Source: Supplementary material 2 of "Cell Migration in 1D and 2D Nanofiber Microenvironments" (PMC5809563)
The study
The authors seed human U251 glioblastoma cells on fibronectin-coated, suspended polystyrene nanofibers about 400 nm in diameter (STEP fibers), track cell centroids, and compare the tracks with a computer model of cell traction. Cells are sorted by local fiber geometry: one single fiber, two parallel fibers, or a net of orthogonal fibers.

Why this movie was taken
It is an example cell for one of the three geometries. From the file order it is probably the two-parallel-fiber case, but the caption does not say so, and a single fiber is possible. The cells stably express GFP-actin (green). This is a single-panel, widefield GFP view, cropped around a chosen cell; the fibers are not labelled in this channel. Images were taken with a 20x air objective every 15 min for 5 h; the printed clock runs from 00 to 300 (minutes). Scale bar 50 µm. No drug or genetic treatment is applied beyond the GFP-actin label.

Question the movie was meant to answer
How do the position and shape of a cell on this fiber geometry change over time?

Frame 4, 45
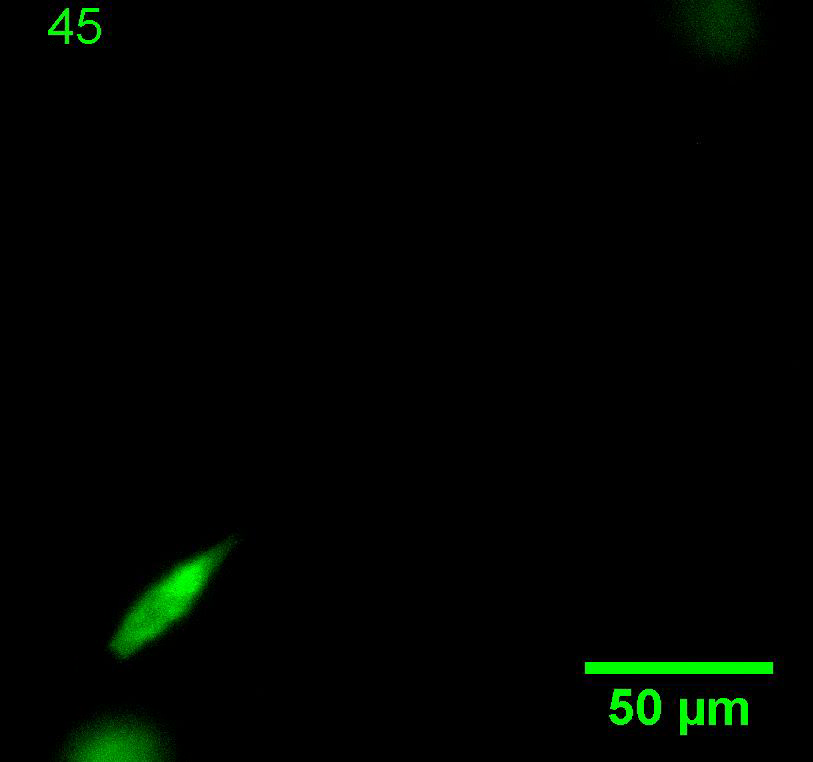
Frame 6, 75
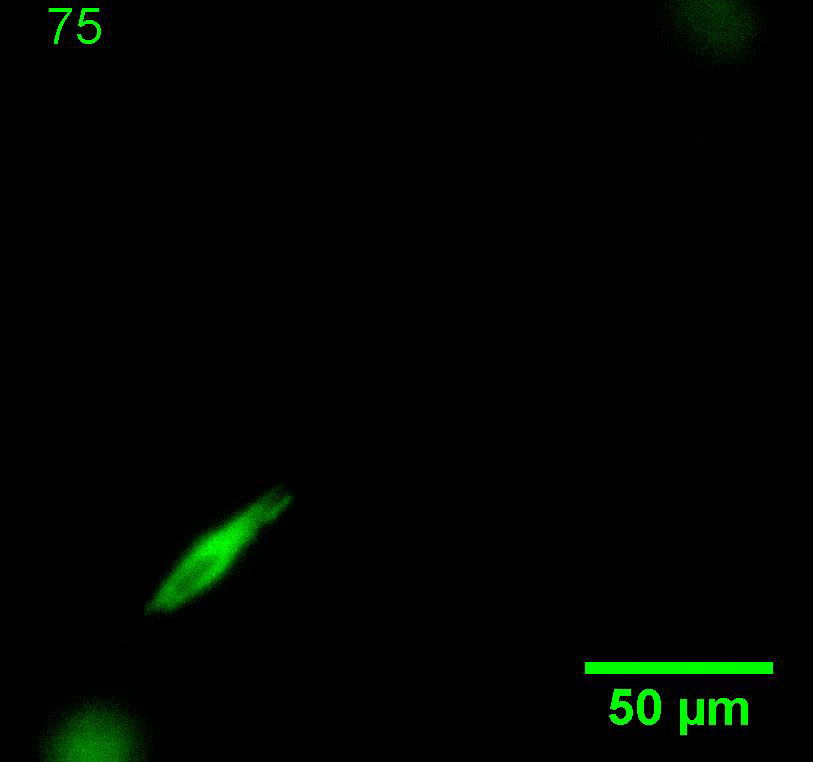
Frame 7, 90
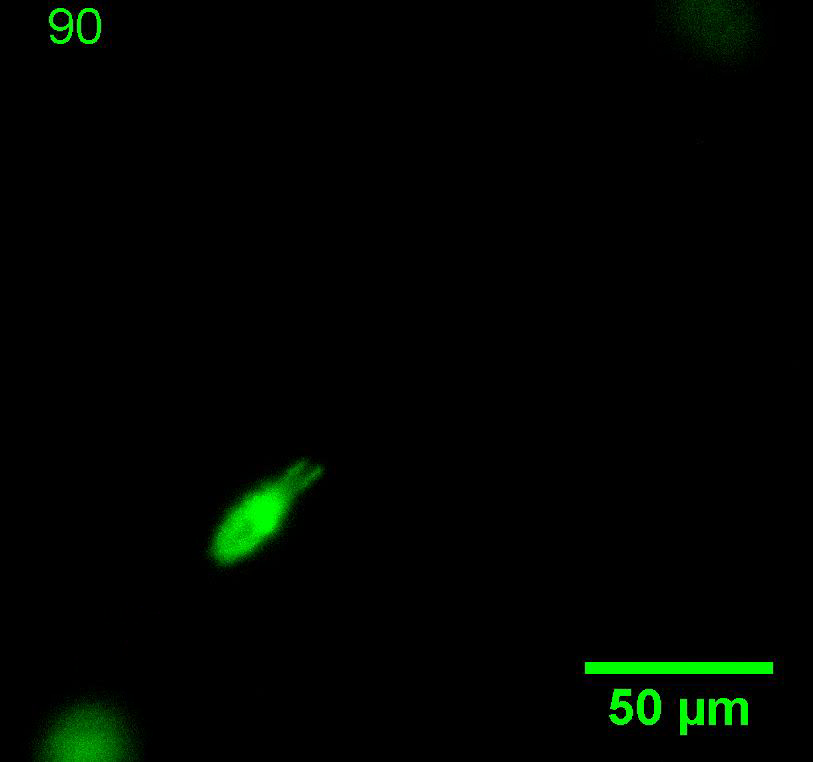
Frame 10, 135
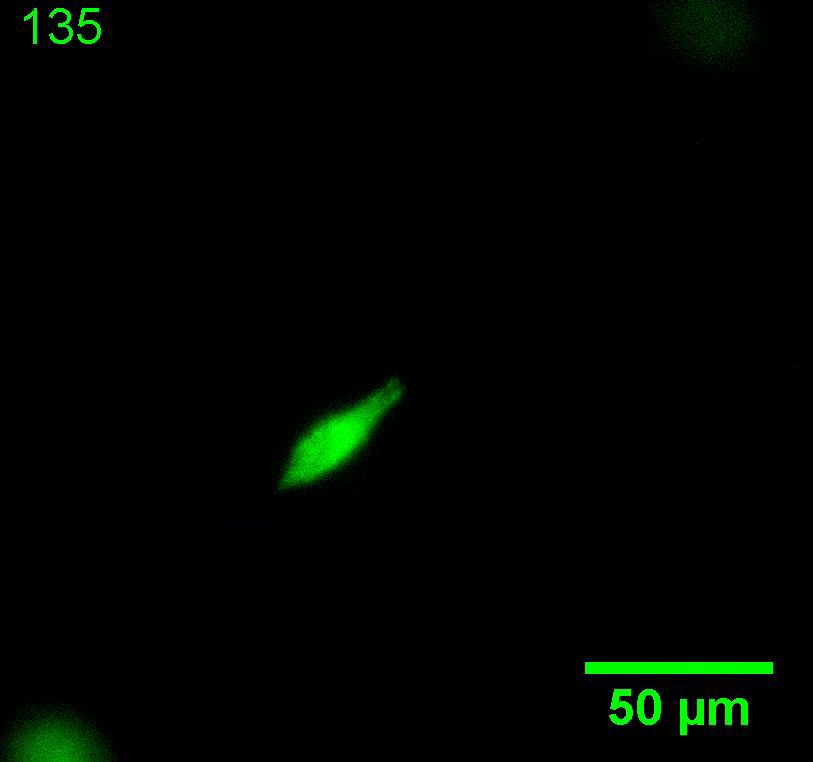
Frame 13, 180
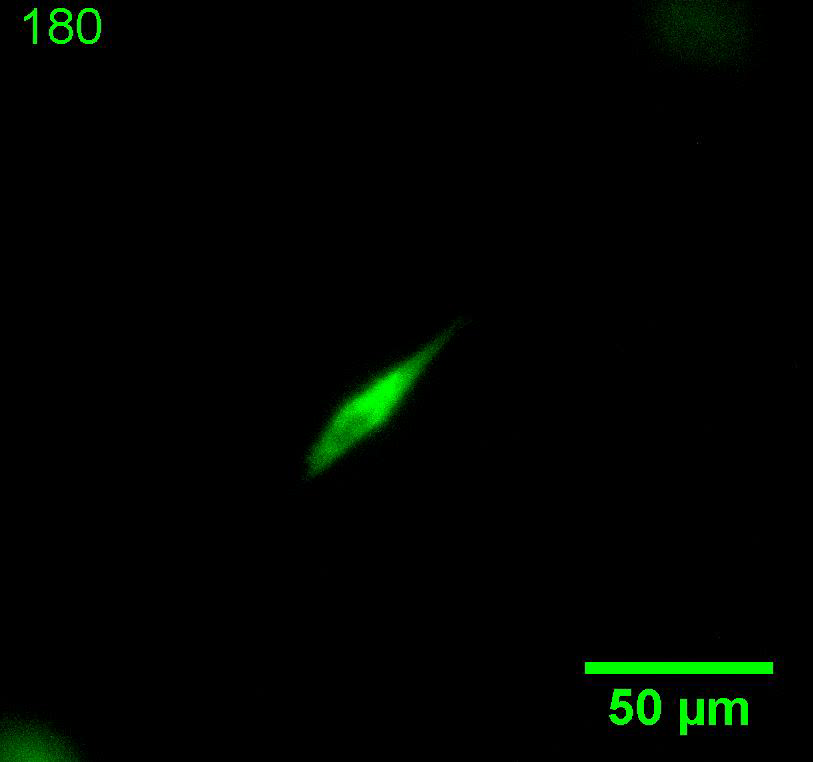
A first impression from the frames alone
Front advance depends on cell length: short cells protrude fast, stretched cells slowly. Seen in frames (rough contact-sheet readings, about 2 µm uncertainty): from lengths of about 38 to 48 µm the front usually gains about 9 to 14 µm in the next 15 min. From about 50 to 60 µm it usually gains only about 6 to 7 µm, except from 90 to 105, when it starts short and gains about 11, and from 120 to 135, when it gains about 12 from roughly 54 µm. In the first 45 min the long cell's front almost stalls, then starts moving once the tail has come in. Established knowledge: membrane or cortical tension can limit actin protrusion in other migrating cells. Inference: stretch may feed back on the leading edge, so rear release would permit the next protrusion as well as recoil the body. The notes treat front growth and rear release as separate motors. Front-tip error enters both length and next step, so some negative correlation is expected by chance.

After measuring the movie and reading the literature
Shorter cell's front tends to advance more
In one brain-tumour cell on two parallel nanofibers, the front gained at least 8.5 µm in the next 15 minutes in 7 of 8 steps that began with the cell short, but some long-cell steps were just as fast, the cause was not tested, and similar length-speed links are already known on one-dimensional tracks.

What is missing comes first. Nobody cut the tail, measured tension or sampled faster than 15 min, and there is one cell on parallel fibers, so cause is untested. One available test went against faster protrusion: rear length does not predict front advance relative to the cell body.

The cell is the two-parallel-fiber example of Fig 2b. It crawls to the upper right for four hours, lengthening and shortening, then reverses. The first reader proposed that short cells protrude fast and stretched cells slowly, perhaps through tension.

I measured both ends on the long axis at several grey thresholds. Of 8 steps that began below 48 µm, 7 gained at least 8.5 µm; but 2 of 4 steps that began at 50 µm or more gained over 10 µm (threshold 25). So short starts are usually fast, while long starts are mixed. In the stated window the correlation is -0.41 to -0.54, mostly not significant, and it is lost at threshold 60, which removes the dim tip. The early stall is solid, though a single event: in 45 min the front gains about 2-3 µm at thresholds 15-40 while the rear comes in about 17 µm, and then the front advances about 10 µm per step. With it, r is -0.61 to -0.71. Tip error alone rarely gives that (P at or below 0.008), but can give the stated-window value (P 0.04-0.23).

The rear part of the cell predicts the next front step better than the front part does (r about -0.65 against -0.13 to -0.30). This survives correction for six predictors at two thresholds, is marginal at a third and fails at threshold 60. Rear length keeps a partial correlation of -0.52 to -0.61 when the previous body step is held fixed. The simplest reading is release and re-extension around a bounded length. At 90 min the short cell grew at both ends, as that predicts, but at 210 min an equally short cell did not. Polarity remains a rival, since slow steps fall at start-up, a pause and the approach to reversal. Stage movement is too small to matter.

The single-fiber cell gives weak support: the rear predictor holds at 1 of 3 thresholds. The net cell has no defined front.

All five figures show centroids, pooled statistics, simulations or example images, with no length or end tracking. The nearest opened paper, a review of 1D migration, already says short cells are fast and long cells slow, and that rearward protrusions affect the front very little. What is left is a one-cell hint that the rear goes with the next front step on suspended fibers.

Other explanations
1. Polarity or persistence state (about 25%). For: slow front steps fall at start-up (0-45 min), a pause (150) and before reversal (240); the rear forks and extends before reversal; dF correlates with the same-step body shift (r 0.62 and 0.74 at thresholds 15 and 25). Against: rear length keeps partial r -0.52/-0.55/-0.61 given the previous body step (p 0.07/0.054/0.027), while the previous body step adds little given rear length (-0.02/-0.11/-0.27). Not excluded.
2. Chance plus tip visibility (about 20%). For: 14-17 serial steps of one cell, threshold dependence, dim tips (dF at 180 min is 7.5-16.2 µm by threshold). Against: no-feedback simulation for frames 1-18 (P <=0.008); leave-one-out never changes the sign at thresholds 15 and 25.
3. Membrane or cortical tension (about 5% as a demonstrable cause). For: stretch inhibits actin assembly in neutrophils (PMC4900667). Against: no tension measured; front-part length does not predict dF.
4. Limited actin supply: the authors' simulator fixes total protrusion length at 100 µm. Not separable.
5. Stage drift: tested in a check. The faint upper-right neighbour shifts backward about 9 µm in 5 h, step s.d. 0.38 µm; its steps do correlate with cell front steps (r 0.59, p 0.025), but are far too small to make 10 µm steps. The lower-left neighbour is uncorrelated (r -0.02). Drift cannot change L.

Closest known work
Nearest opened: PMC11062138, review of 1D mesenchymal migration. Same: 'Short cells are rather fast and long cells rather slow' (citing Leal-Egana 2017, Hennig 2020), rear oscillation with a steadier front, elastic front-rear coupling, long rear protrusions favouring reversal. Differs: whole-cell speed rather than next-step front advance, mostly flat lanes; it says rearward protrusions affect front motion very little, which goes against a strong coupling. The papers it cites were not opened.
PMC4900667 (opened): stretch and tension inhibit actin assembly in neutrophils; proposed mechanism, different cell.
PMC2982804 (opened): cells on lines reach a steady-state length through microtubules; spreading, not migrating.
PMC9395190 (opened): front-back timing of contraction drives motion in cell-derived matrix; no length-front regression in the passages read.
PMC6414652, PMC9982589, PMC6863396: openings only.
Left as new: a within-cell, step-by-step hint, in one U251 cell on suspended fibers, that the rear part rather than the front part goes with the next front step.

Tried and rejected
Whole movie with a fixed front: r -0.20 to -0.28, because the cell reverses after 255 min. New leading end after reversal pooled in: r -0.62 to -0.70 (20 steps, thresholds 15-40), -0.46 to -0.55 without the first three; at threshold 60 -0.36 and -0.15. Body width: no support in the stated window; support in frames 1-18 at thresholds 15 and 25 (r 0.62, 0.48). Linear detrending keeps the sign (-0.53, -0.43 at thresholds 15, 25). Rear length at threshold 60: r -0.21, partial -0.37, not significant. dF minus body step: not significant at any threshold. Correction for six predictors: passes at thresholds 15 and 25, marginal at 40, fails at 60. Movie 3 rear predictor: 1 of 3 thresholds. A check failed and was rerun; a check was refused (search limit).

